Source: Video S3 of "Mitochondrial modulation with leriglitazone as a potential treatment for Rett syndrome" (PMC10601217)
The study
Rett syndrome is a neurodevelopmental disorder usually caused by mutations in the X-linked gene MECP2. The authors examine mitochondrial shape, dynamics and energy production in patients' primary skin fibroblasts and in female Mecp2-mutant mice, and test what leriglitazone (LGZ), a drug that activates PPARγ, does to them.

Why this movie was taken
It shows live Rett patient fibroblasts treated with LGZ (in the study, 100 or 500 nM for 48 h; the dose and patient line for this movie are not stated). Companion movies show control and untreated Rett fibroblasts. Mitochondria are stained with MitoTracker Green, displayed here in greyscale; nothing else is labelled. Single panel, confocal, 63x oil objective, 0.73 s between frames, about 2 min in total. The clock is at top left; the bar there that changes length appears to be a time-progress bar. The fixed bar at bottom right is the scale bar, 10 µm.

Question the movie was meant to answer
How does the mitochondrial network behave over two minutes in LGZ-treated Rett fibroblasts, including any fusion and fission, and does the treatment make a difference?

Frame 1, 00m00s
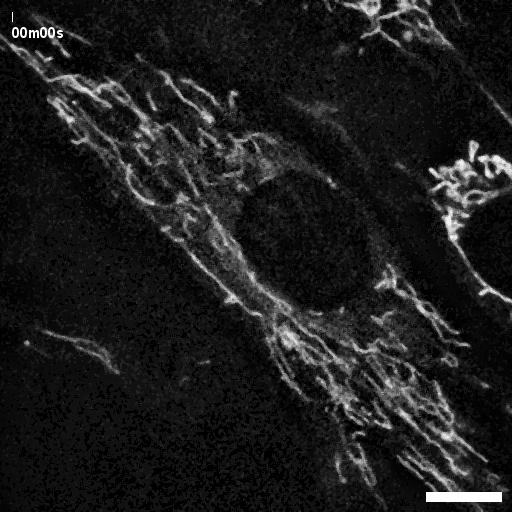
A spindle-shaped skin fibroblast from a Rett patient, treated with leriglitazone, holds most of its mitochondria as long, thin tubules running along the cell's axis. They crowd into the two cytoplasmic lobes at either end of the dark, unstained nucleus and squeeze past it in a narrow bundle along one flank. In fibroblasts, such alignment usually reflects microtubules, along which kinesin and dynein carry mitochondria; the tracks themselves are unlabelled here. Mitofusins and OPA1 fuse the tubules, mixing their contents, while DRP1 divides them, often where the ER wraps around them. MECP2 loss may disturb this balance indirectly, through altered gene expression, and PPARγ activation could shift it back by promoting mitochondrial biogenesis and oxidative metabolism.

At this moment the network is tubular rather than fragmented: many tubules extend several micrometres, some apparently branching or looping, alongside a few short rods. A neighbouring cell packs thicker, curlier, brighter mitochondria around its nucleus, so cells differ even under one treatment. MitoTracker Green mainly reports where mitochondria are, not how well they respire. In a single optical section, crossings can mimic junctions and gaps can be tubules leaving focus, so fusion and fission must be judged over time, and any drug effect against the companion movies.

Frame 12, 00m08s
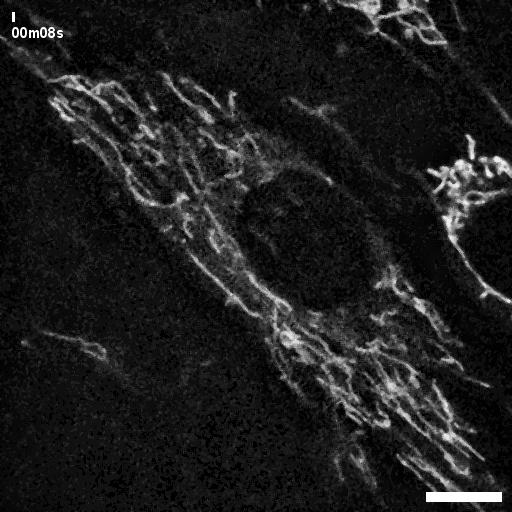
Over these eight seconds the fibroblast mostly keeps its network, while individual tubules flex and shift slightly. The long arc beside the nucleus and the bundle along its flank hold their shape and position, as expected if cytoskeletal and ER contacts restrain the tubules while motors and cytoplasmic jostling bend them. In the upper lobe, a curled mitochondrion now shows as a small ring, which could be a bent tubule whose ends overlap rather than a fused loop.

The isolated pair of strands outside the main cell, probably in a thin part of another cell, changes more: its forked far end now reads as a closed loop, with the stretch beyond it faded. Curling, retraction or end-to-end contact could do this, but so could a focus change. Faint threads appearing over the nucleus, while tubules at both cell ends dim, favour some focal drift. No fusion or fission is secure yet, and nothing suggests widespread fragmentation.

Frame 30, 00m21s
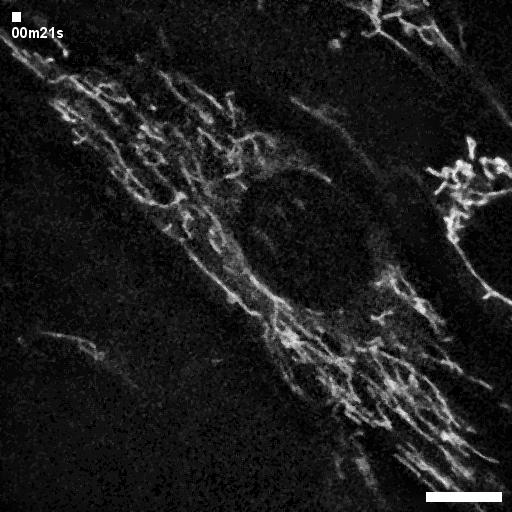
The fibroblast keeps its long tubular network, but two places suggest remodelling. The outer strand along the margin of the upper lobe was continuous with the nearby arc until about 11 s. By 14 s a gap of several micrometres separates a short forked piece from the remaining strand, whose free end lies beside the arc, and a gap is still seen at 21 s, with a faint bridge in some frames. DRP1-driven scission followed by recoil would fit, as would a strand that was only touching its neighbour pulling away, or its middle leaving focus. With DRP1 and ER unlabelled, this remains a candidate fission.

At the opposite lobe's edge, a curled mitochondrion straightens toward a thin tubule that runs on along the cell's axis. The two ends meet at about 10 s, stay close until about 17 s, and stand apart again by 21 s. Brief docking, a transient fusion, or overlap in depth could each do this.

Sharper mitochondria in the narrow tail probably entered the focal plane, since they brighten in place. In the isolated strands, the loop is less distinct and the stretch beyond faintly returns, weakening earlier thoughts of retraction or fusion there.

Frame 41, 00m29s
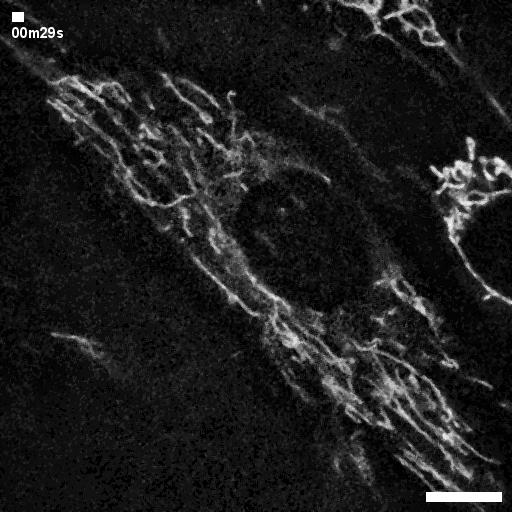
The fibroblast may now be fusing two mitochondria beside the nucleus. At 21 s the long arc ended in a bright knob, close to a tubule descending through the upper lobe. By 24 s the knob has thinned and the arc's tip meets that tubule, making a continuous U that persists, with some flicker, to 29 s. Tip contact followed by mitofusin-driven outer-membrane and OPA1-driven inner-membrane fusion would fit. So would docking without fusion, or the knob unbending in a slightly different plane. MitoTracker Green shows the contact but not whether the matrices mix, so this is a candidate fusion.

The earlier candidate fission looks weaker: a faint strand now runs from the forked piece into the gap, suggesting its middle had partly left focus. The tail mitochondria fade in place again, also consistent with focal drift. The small ring persists, and the network remains tubular, with local remodelling rather than general fragmentation.

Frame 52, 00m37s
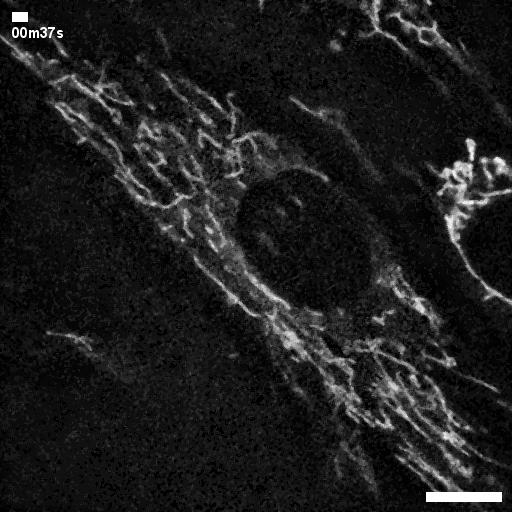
The fibroblast keeps its tubular network, with tubules flexing in place and no division or fusion secured. Several apparent remodelling events come and go together within a second or two. At 32, 35 and 37 s mitochondria in the narrow tail sharpen, the forked piece at the margin brightens beside its gap, and the loop near the lobe's tip opens into a spiky, branched shape. At 33-34 s and again at 36 s the tail fades, the loop looks closed and the strand looks continuous. Mitochondria would be unlikely to divide and refuse in such synchrony, so the focal plane is probably sampling different levels of a three-dimensional network. This further weakens the earlier candidate fission.

At the opposite lobe's edge, the thin tubule aligned with the cell's axis moves its far end outward by nearly 1 µm. Its tip stays sharp as it advances, so pulling by a motor along a microtubule is likelier than a focus change, though neither motor nor track is labelled.

The candidate fusion beside the nucleus stays open: the arc's tip remains at or very near the descending tubule, but by 37 s the junction is kinked and less smooth.

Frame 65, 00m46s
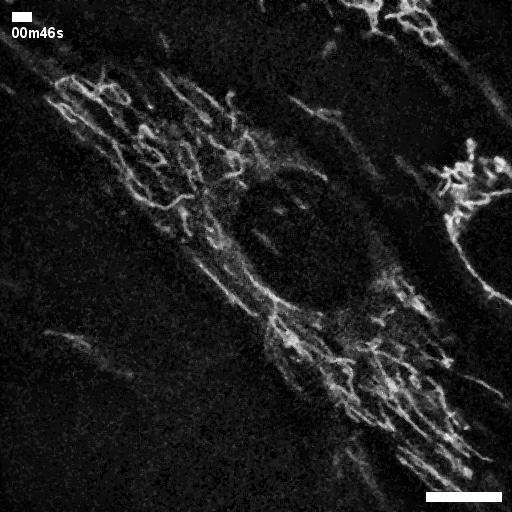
The treated fibroblast keeps its tubular network, and its one candidate fusion beside the nucleus now looks less secure. At 38 s the long arc still runs into the descending tubule as a smooth U, but by 40-42 s its tip ends freely beside it, and at 46 s the two lie close without a clear join. Docking without fusion, a transient fusion that parted again, or two tubules passing at different depths would all fit.

At the opposite lobe's edge, the thin tubule keeps extending until about 43 s, when its tip lies roughly 1.6 µm beyond its place at 29 s. Such steady, one-way movement at about 0.1 µm per second would fit motor-driven pulling. In the brightest neighbouring cell, a side branch on the tubule that hugs the nucleus shortens from about 1 to 0.5 µm while its parent stays sharp; retraction or tilting out of the plane could do this.

Three short mitochondria sharpen over the nucleus by 46 s, probably in the thin cytoplasm above or below it. The isolated strand's far stretch also returns, so its earlier fading was probably not retraction. No lasting division or fragmentation appears.

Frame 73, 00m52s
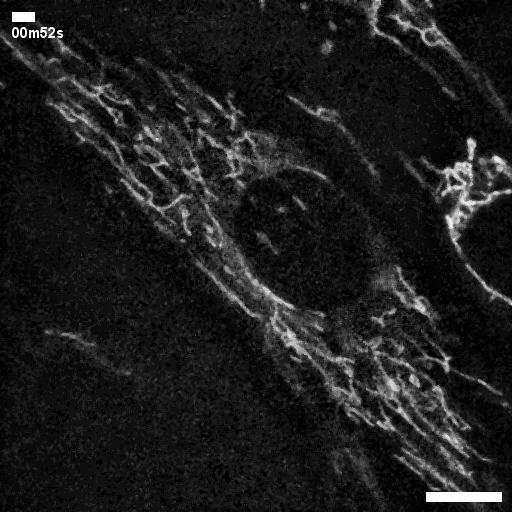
The fibroblast keeps its tubular network, with one small rearrangement that seems to outlast the focus changes. In the lobe above the nucleus, the descending tubule, at first a narrow hairpin, gathers into a small triangular loop by about 49 s, and the loop persists to 52 s. Bending by motors or cytoskeletal jostling that brings neighbouring stretches into contact is the likeliest cause; a new junction by fusion is possible, but overlap would look the same.

Beside it, the long arc's tip stays free, further favouring temporary contact over lasting fusion. The arc itself now looks like two overlapping strands, with its outer strand seemingly offset from the tubule above. This could suggest division, but at 50 s they look continuous again, just as the tip loop closes and the tail dims. Such coordinated reversal points to shifting focus, so this is not secure fission.

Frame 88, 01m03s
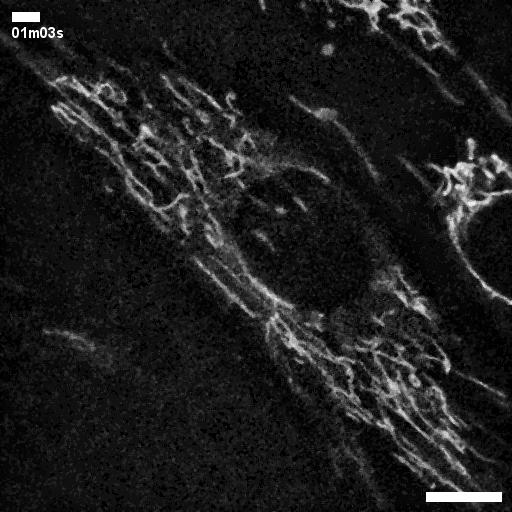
The fibroblast keeps its tubular network, and the possible break in the long arc now looks unlikely. Its outer strand again runs smoothly into the tubule above it through 58-63 s, so the offset at 52 s was probably overlap or a change in focal level. The arc's free tip still lies beside the descending tubule without a lasting join.

Elsewhere in this lobe, the tubules mostly bend. The branched mitochondrion near its tip draws into a rounder curl by 63 s, though its shape fluctuates, and another tubule's end at the margin becomes a clear hook.

At the opposite lobe's edge, a strand ends in a bright knob just short of the thin tubule beyond. The two have stood apart since about 21 s, and only a faint bridge suggested a join at 52 s, so this gap is not evidence of a new division.

In the brightest neighbouring cell, the shortened side branch sinks into its parent tubule and can no longer be resolved after about 60 s, leaving at most a small bump. Because the parent stays in focus, the branch probably retracted or was folded along it, although a tilt out of the plane is possible.

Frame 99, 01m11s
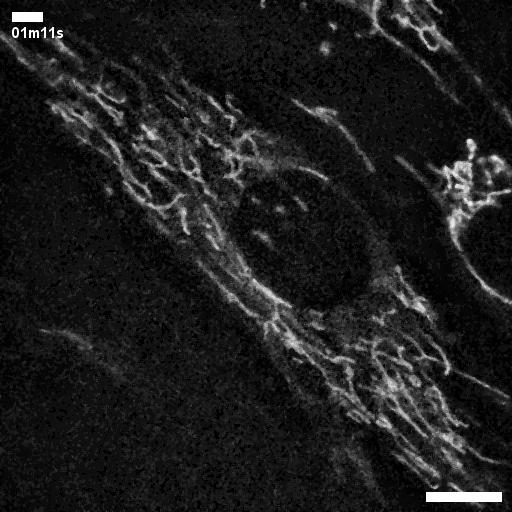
The fibroblast keeps its tubular network, and its clearest changes are still bends rather than secure fusion or fission. Near the upper lobe's tip, the curl opens into a forked shape at 67-68 s and again at 71 s while the tail mitochondria sharpen, and rounds again between. That pairing has recurred with shifts in focal level, so motor pulling is not needed to explain the curl.

Beside the nucleus, an angular loop becomes larger and clearer by 68-71 s, and the hook at the lobe's margin loosens into a zigzag. Both could reflect flexing of tethered tubules, but focus may contribute. The long arc's tip stays free, still without a lasting join.

At the opposite lobe's edge, the small gap beyond the knobbed strand persists without widening, as expected of two neighbouring ends that only touched earlier. The short mitochondria over the nucleus barely move, suggesting that they are held in place rather than being transported.

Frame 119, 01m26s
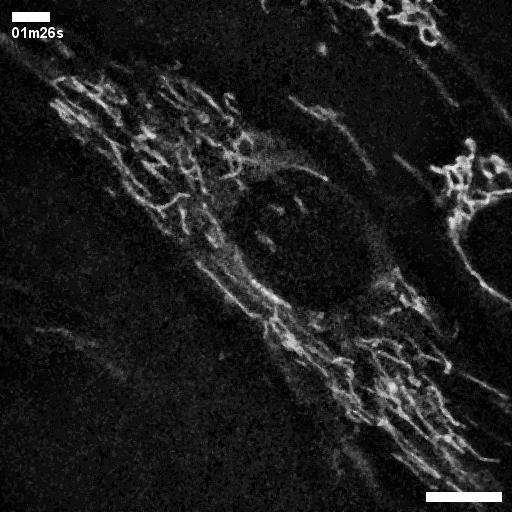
The fibroblast gains a new candidate fusion in the opposite lobe, near the nucleus. A short forked tubule there ends about 1 µm from a bright paired strand until 79 s. Its near end then lengthens within a few seconds and reaches or almost reaches the strand by 84-86 s, while its forked end stays put. Motor-driven extension ending in docking, and perhaps fusion through mitofusins and OPA1, would fit, as would a hidden end tilting into focus.

Elsewhere mitochondria bend reversibly. The tubule at the upper lobe's margin re-forms its hook by 73 s and is curled again at 86 s. Inside that lobe, another mitochondrion switches between a sharp fold and nearly parallel limbs. Intermittent motor or cytoskeletal forces on tubules held at a few points would probably do this, without any membrane scission.

The long arc's base looks kinked at 78 and 86 s, with a strand continuing beyond it like a branch, so an underlying tubule crossing the focal plane is likelier than a new junction. At the lobe's far edge, the gap beyond the knob persists with little change in width.

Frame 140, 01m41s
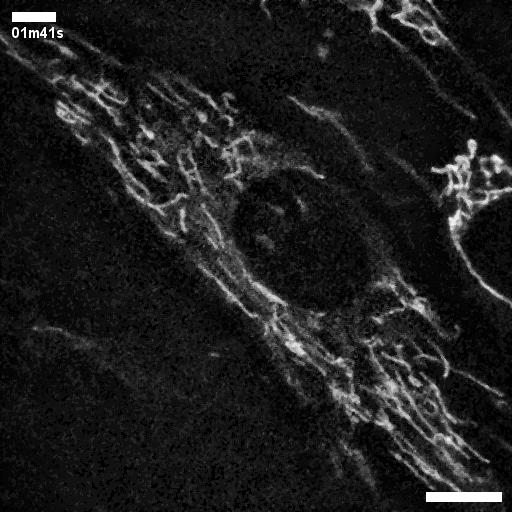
The fibroblast holds its new contact in the opposite lobe: from about 89 s to 101 s the short forked tubule runs without a visible break into the paired strand. Contact held for over ten seconds strengthens the candidate fusion, but tethering or overlap could look the same without a test of matrix mixing.

The candidate fission at that lobe's far edge looks weaker. The knob gives way to a smooth downward curve, and between 94 and 101 s the thread beyond nearly reaches it. Two neighbouring tubules moving or crossing at changing depths would explain this more simply than division followed by refusion.

Beside the nucleus, the rounded loop opens by 88 s and becomes more angular through 101 s, probably by flexing between attachment points. At the upper lobe's margin, elongated strands gather into a compact looped cluster, and the stretch linking it to the long arc, continuous at 92 s, is missing by 99-101 s. Retraction or scission could do this, but the tail sharpens at the same time, so focus change remains likely.

In a neighbouring cell, a thin tubule reaches about 2 µm farther by 101 s, as motor-driven extension would predict.

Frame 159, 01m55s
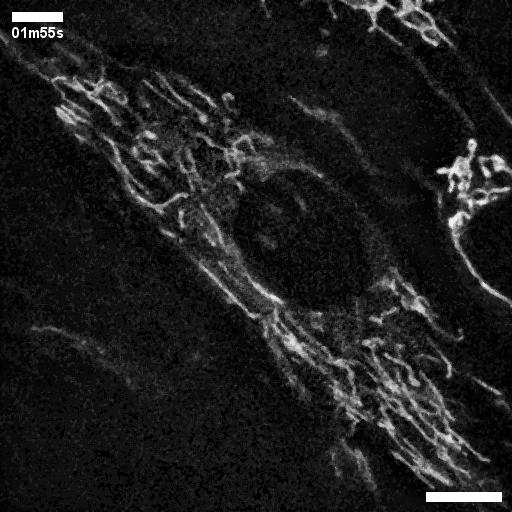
The fibroblast loses one candidate fusion and gains another. In the opposite lobe, the short forked tubule stays joined to the paired strand until about 107 s, then draws back, leaving a gap of about 0.6 µm by 115 s. Joining for some 20 s and parting near the same place fits docking, overlap, or a brief 'kiss and run' fusion, as reported in HeLa cells (PMC3359327); matrix mixing is not measured here.

Beside the nucleus in the upper lobe, a short kinked tubule reaches the angular loop by 103 s, and the two look connected through 114-115 s while both change shape. Fusion, tethering or overlap remain possible.

Deeper in that lobe, the zigzag mitochondrion rounds into a ring-like curl by about 110-115 s, probably by bending. The fine thread on the branched mitochondrion near the lobe's tip shows again from about 108 s, where it was seen at 40-47 s, so it probably re-entered focus. A thin link between the margin cluster and the long arc returns faintly at 102-104 s and is lost again by 115 s.

In the opposite lobe, a faint straight thread appears from about 107 s, reaching toward the nucleus. The gap at that lobe's edge has widened again. No secure fission appears.

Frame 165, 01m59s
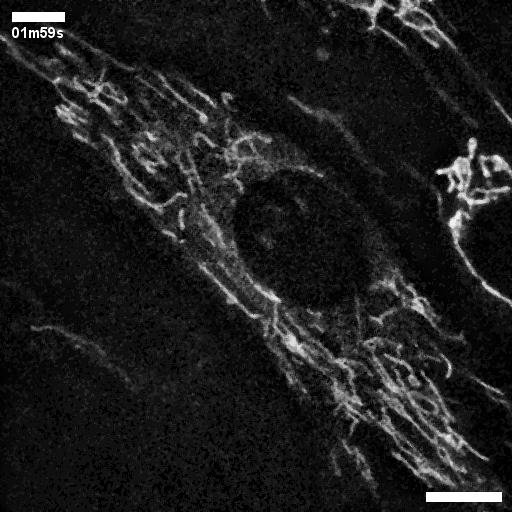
The fibroblast keeps its tubular network, and the candidate fusion beside the nucleus now looks less likely. The kinked tubule that met the angular loop at 115 s arches into a hook by about 116 s, leaving a small gap. Its end reaches or nearly reaches the loop again at about 117-118 s, then stands apart by 118-119 s. Contact that comes and goes within seconds fits a flexing tip touching or overlapping its neighbour, perhaps while tethered, better than a lasting fusion, though small focus changes could also make the join flicker.

In the opposite lobe, the short forked tubule stays about 0.7 µm from the strand it had joined, and the straight thread beside it grows clearer and reaches slightly farther over the nuclear edge, as a newly drawn-out tubule or one entering focus would.

The long arc's tip remains free, and the gap at the lobe's edge persists. Nearly two minutes therefore show tubules bending, extending and meeting briefly, without secure fusion, fission or fragmentation. Whether leriglitazone contributes to this cannot be judged from this one cell.

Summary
The Rett fibroblast holds its mitochondria as long tubules along the cell axis, in two lobes joined by a narrow bundle beside the nucleus. In fibroblasts, microtubule motors move and bend such tubules, mitofusins and OPA1 fuse them, and DRP1 divides them. None of these proteins was labelled here.

The network stayed tubular from 0 to 119 s, and tubules mostly bent in place. Four meetings came apart again: two ends at the opposite lobe's edge (about 10-17 s), the long arc and a descending tubule (24-38 s), a short forked tubule and a paired strand (a gap of 1 µm closed over 79-89 s, stayed closed to 107 s and was about 0.7 µm by 118 s), and a kinked tubule and an angular loop (103-115 s, then flickering). A candidate fission at 14 s weakened when a faint strand appeared in its gap by 29 s; a break at the upper margin after 92 s partly refilled at 102-104 s. Some tubules also travelled: one at the opposite lobe's edge advanced its tip about 3 µm between 26 and 75 s. The tail and the mitochondria over the nucleus repeatedly sharpened and faded, so shifting focus probably produced some apparent breaks and joins.

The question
The movie answers this partly. It shows clearly that this LGZ-treated cell keeps a tubular network over two minutes, without general fragmentation (compare 0, 52 and 119 s), and that its tubules flex, extend and meet for seconds to tens of seconds. The meetings are candidate fusions, but one optical section with matrix staining cannot separate docking, overlap and brief 'kiss and run' fusion, which is known in HeLa cells (PMC3359327). No fission is secure, so event rates cannot be given. It does not show whether the treatment makes a difference. In the companion movies, one field each, control and untreated Rett cells also keep tubular networks. After correcting for drift, the correlation of the mitochondrial pattern with itself 40 s later was similar: 0.75 here, 0.77 in control, 0.71-0.74 in untreated Rett cells. Cells differ too much in shape and focus for that to be a test; it requires blinded counts across many cells.

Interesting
1. A neighbouring cell packs thicker, curlier, brighter mitochondria around its nucleus, and a side branch on one of its tubules shortens from about 1 µm at 39 s until it is lost by 60 s. If the donor is female, X-inactivation mosaicism could contribute to the difference between cells, as could cell cycle, thickness or stress. The difference is clear, its cause a guess. Sort or clone cells by the MECP2 allele they express, then compare morphology with and without LGZ.

2. In another neighbouring cell, a thin tubule's tip moves outward through most of the movie, fastest at 82-95 s (about 3 µm, 0.2 µm per second). In other cells, KIF5B pulls such thin tubules along microtubules (PMC7478960), and progressive advance fits this better than oscillating focus. Confidence is moderate. Image in 3D with labelled microtubules, then depolymerise them or deplete KIF5B.

3. The same cell shows a ring-shaped mitochondrion from about 29 s, which becomes an elongated loop by 119 s if it is the same one. After uncoupling, most apparent rings in other cells were indented spheroids without a true hole (PMC5762872), whereas this one is a wide loop continuous with tubules, so bending or end-to-side contact is likelier than lost potential. Confidence is low. Use super-resolution z-stacks, a membrane-potential dye, and photoactivated matrix GFP to test whether the ring is continuous.

